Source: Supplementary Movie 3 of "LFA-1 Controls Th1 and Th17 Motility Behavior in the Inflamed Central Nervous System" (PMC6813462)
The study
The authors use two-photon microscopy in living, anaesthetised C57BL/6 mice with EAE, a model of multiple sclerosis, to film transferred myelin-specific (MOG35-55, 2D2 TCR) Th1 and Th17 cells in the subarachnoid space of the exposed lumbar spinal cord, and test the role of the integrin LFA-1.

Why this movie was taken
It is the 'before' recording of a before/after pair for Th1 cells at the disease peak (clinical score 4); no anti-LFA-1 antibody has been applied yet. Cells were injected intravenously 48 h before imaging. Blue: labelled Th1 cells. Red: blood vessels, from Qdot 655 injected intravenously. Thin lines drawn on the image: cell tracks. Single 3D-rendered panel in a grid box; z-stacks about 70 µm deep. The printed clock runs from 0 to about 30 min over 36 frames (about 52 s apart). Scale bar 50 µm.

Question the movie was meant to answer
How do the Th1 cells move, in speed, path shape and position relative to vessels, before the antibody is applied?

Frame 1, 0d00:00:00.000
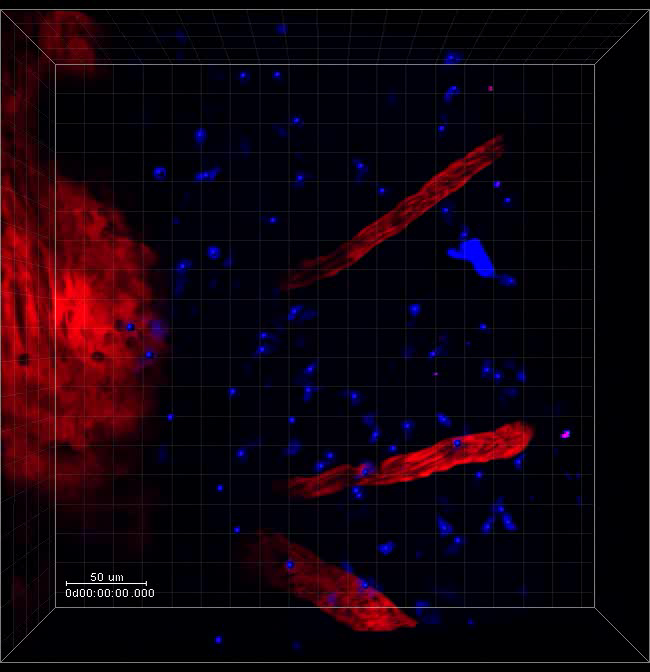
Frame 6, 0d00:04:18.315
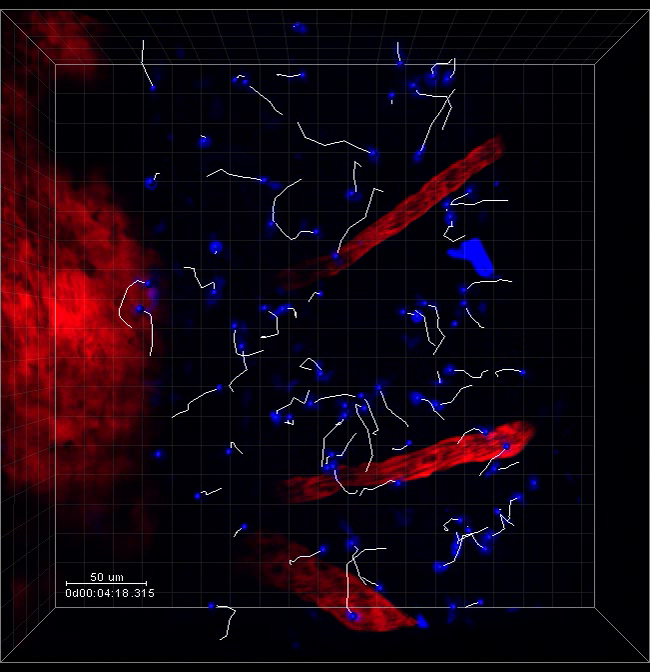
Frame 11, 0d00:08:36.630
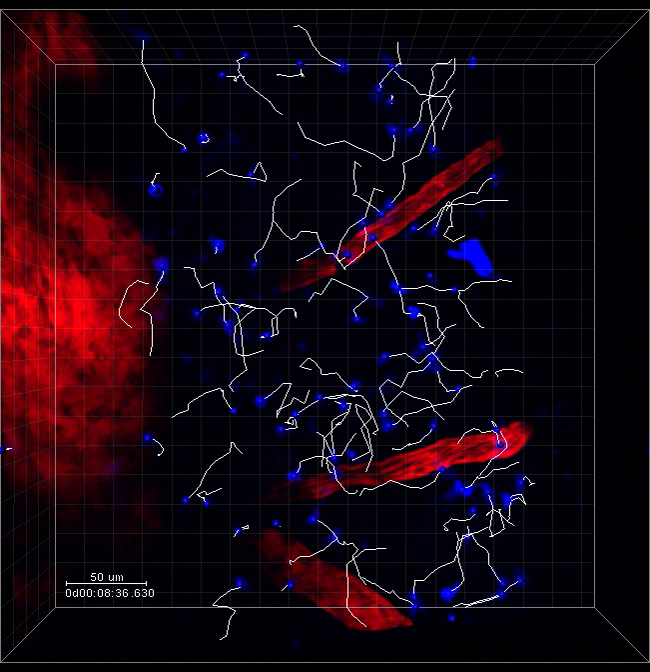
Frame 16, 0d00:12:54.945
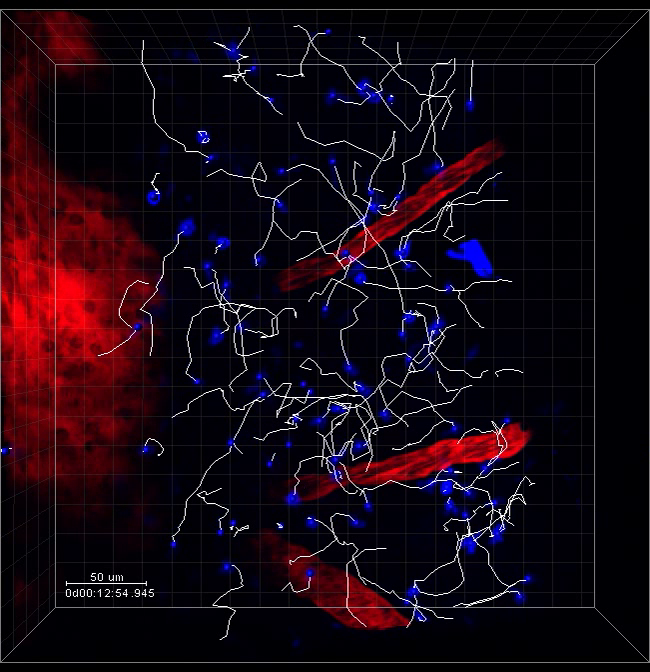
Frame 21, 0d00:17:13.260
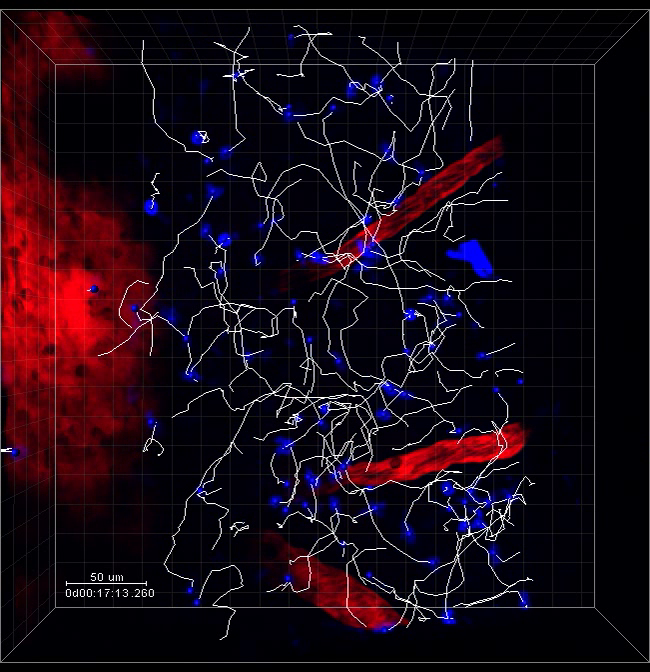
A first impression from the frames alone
Successive Th1 cells use the same spot on the wide vessel's wall. Frames: two cells sit at this margin at the start with diffuse Th1 signal beside them. A cell that appeared over the plasma reaches the same place by frame 16. Around frames 18-21 a cell leaves from it into the tissue while another meets it there, and one waits there until about frame 25 before moving over the vessel. Their tracks meet in a small node, while most of the remaining visible margin carries few tracks. Established: leukocyte exit from vessels is often focal. Inference: the spot may be a local portal with high adhesion-molecule or chemokine presentation, a thinned basement membrane, or a perivascular antigen-presenting cell. With only about four or five cells and a projected view, chance or a wall that is in focus only there could also explain it.

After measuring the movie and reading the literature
T cells revisit one vein-edge spot, no portal shown
Labelled T cells were near one short stretch of a large spinal vein's outline in three spells during half an hour, but three tracks of seven is no more than chance and the view cannot show whether any cell crossed the wall.

T cells leaving blood often do so at preferred places, so a wall spot used by one cell after another would matter. The decisive test, the depth and side of each crossing, cannot be run on this rendered view.

The tracks exist, but the description is generous. Of the two cells present at the start, one never comes within 10 µm of the node; the other begins about 24 µm below it, slides past in frames 4-5 and moves on. A third appears over the vein at frame 13 and passes outward at the node near frame 17. A fourth, first marked there at frame 18, moves inward and pauses about 12 µm inside. The last two could be swapped. So 3 of 7 margin tracks share the node, going along, outward and inward: not a queue of exiting cells.

Two measurements disagree about clustering. For tracks, the busiest 20 µm window holds 3 of 7, and random shifts do as well in about 84% of runs. That test detects five planted tracks but not four. For all labelled signal, including unmarked and diffuse cells, the node is the most occupied stretch of the margin, in three spells around frames 1-7, 16-25 and 28-31. The chance of so high a peak is 0.001-0.13 depending on threshold and block length, and 0.018-0.09 within the bulge alone. Bleed-through from red does not explain it. A modest local concentration in this movie is therefore plausible.

It does not establish a portal. The node is where the vein bulges furthest towards the cells, and roaming cells would be expected to meet it. In the same field after anti-LFA-1 the peak is elsewhere: nine marked spot-frames near the node before, zero to four after. The antibody and the time gap confound this, so it neither confirms nor refutes persistence. The edge is 27-35 µm wide. Dye exclusion could not place the cells, and one cell's late readings were hole-like. The authors found very few luminal crawlers and excluded them, which favours cells outside the lumen.

The paper suggests preferential entry points from grouped cells and shows these tracks without marking a site. Shared crossing sites are documented with labelled walls in lymph-node venules. What remains is a weak local concentration in one recording, best explained by geometry and a few independent passages, with a contact site as the main rival. Cause is untested.

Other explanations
1. A local perivascular contact or retention site, for example a resident antigen-presenting cell (about 25%). For: the three spells of signal, the late approach from the tissue, and D's pause; the paper reports stationary cells near vessel walls. Against: D pauses about 12 µm inside, not at the node; no such cell is labelled; not the preferred place in movie 4.

2. A blood-to-tissue exit portal (about 8%). For: C leaves the outline here; exit hot spots are known. Against: 1 of 3 node tracks goes outward from over the vessel, D goes inward, B slides past and the late spot arrives from the tissue; nothing shows C in the lumen. The dye-exclusion test is inconclusive: 1.04 around spots over the vessel (null 1.04) against 0.88 at dark holes; D in frames 27-31 is 0.75-0.92, hole-like, which goes mildly against D being outside the vessel.

3. Unequal visibility or display (about 2% as sole cause). For: blurred edge, unknown depth. Against: tracks touch the margin from y about 200 to 434; no blue-red correlation.

A C/D identity swap is compatible with all of these and would change direction, not place.

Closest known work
Nearest opened: PMC9715433 (passages): in lymph-node high endothelial venules several T or B cells cross at the same site (2.5-2.8 cells per hot spot in 3 h), with trans-FRC crossing favoured at CD11c+ cells. Same: successive lymphocytes at one vessel-wall site. Differs: lymph node, labelled wall, 3D-verified crossings.
PMC6813462 (opened): same movie; suggests preferential entry points but maps none.
PMC10151683 and PMC7694901 (opened, keyword passages): Th1/Th17 in EAE; no single-site use in the passages returned.
PMC8437435, PMC9827561, PMC10407253 (abstracts only): endothelial transmigration hot spots.
Left as new: only a possible, unproven concentration of Th1 signal at one leptomeningeal vein margin in one recording.

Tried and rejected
Exit queue: rejected, because directions are mixed. My first reading, that there was no excess at all: narrowed after total blue signal, including unmarked cells, peaked at the node. Dye exclusion: inconclusive. Red bleed-through: not supported as the cause. Node residence: D's pause is about 12 µm inside. Drift: at most 0.2 px in y and an apparent 4.2 px in x on the narrow vessels, possibly from track lines; the blob check was too noisy.

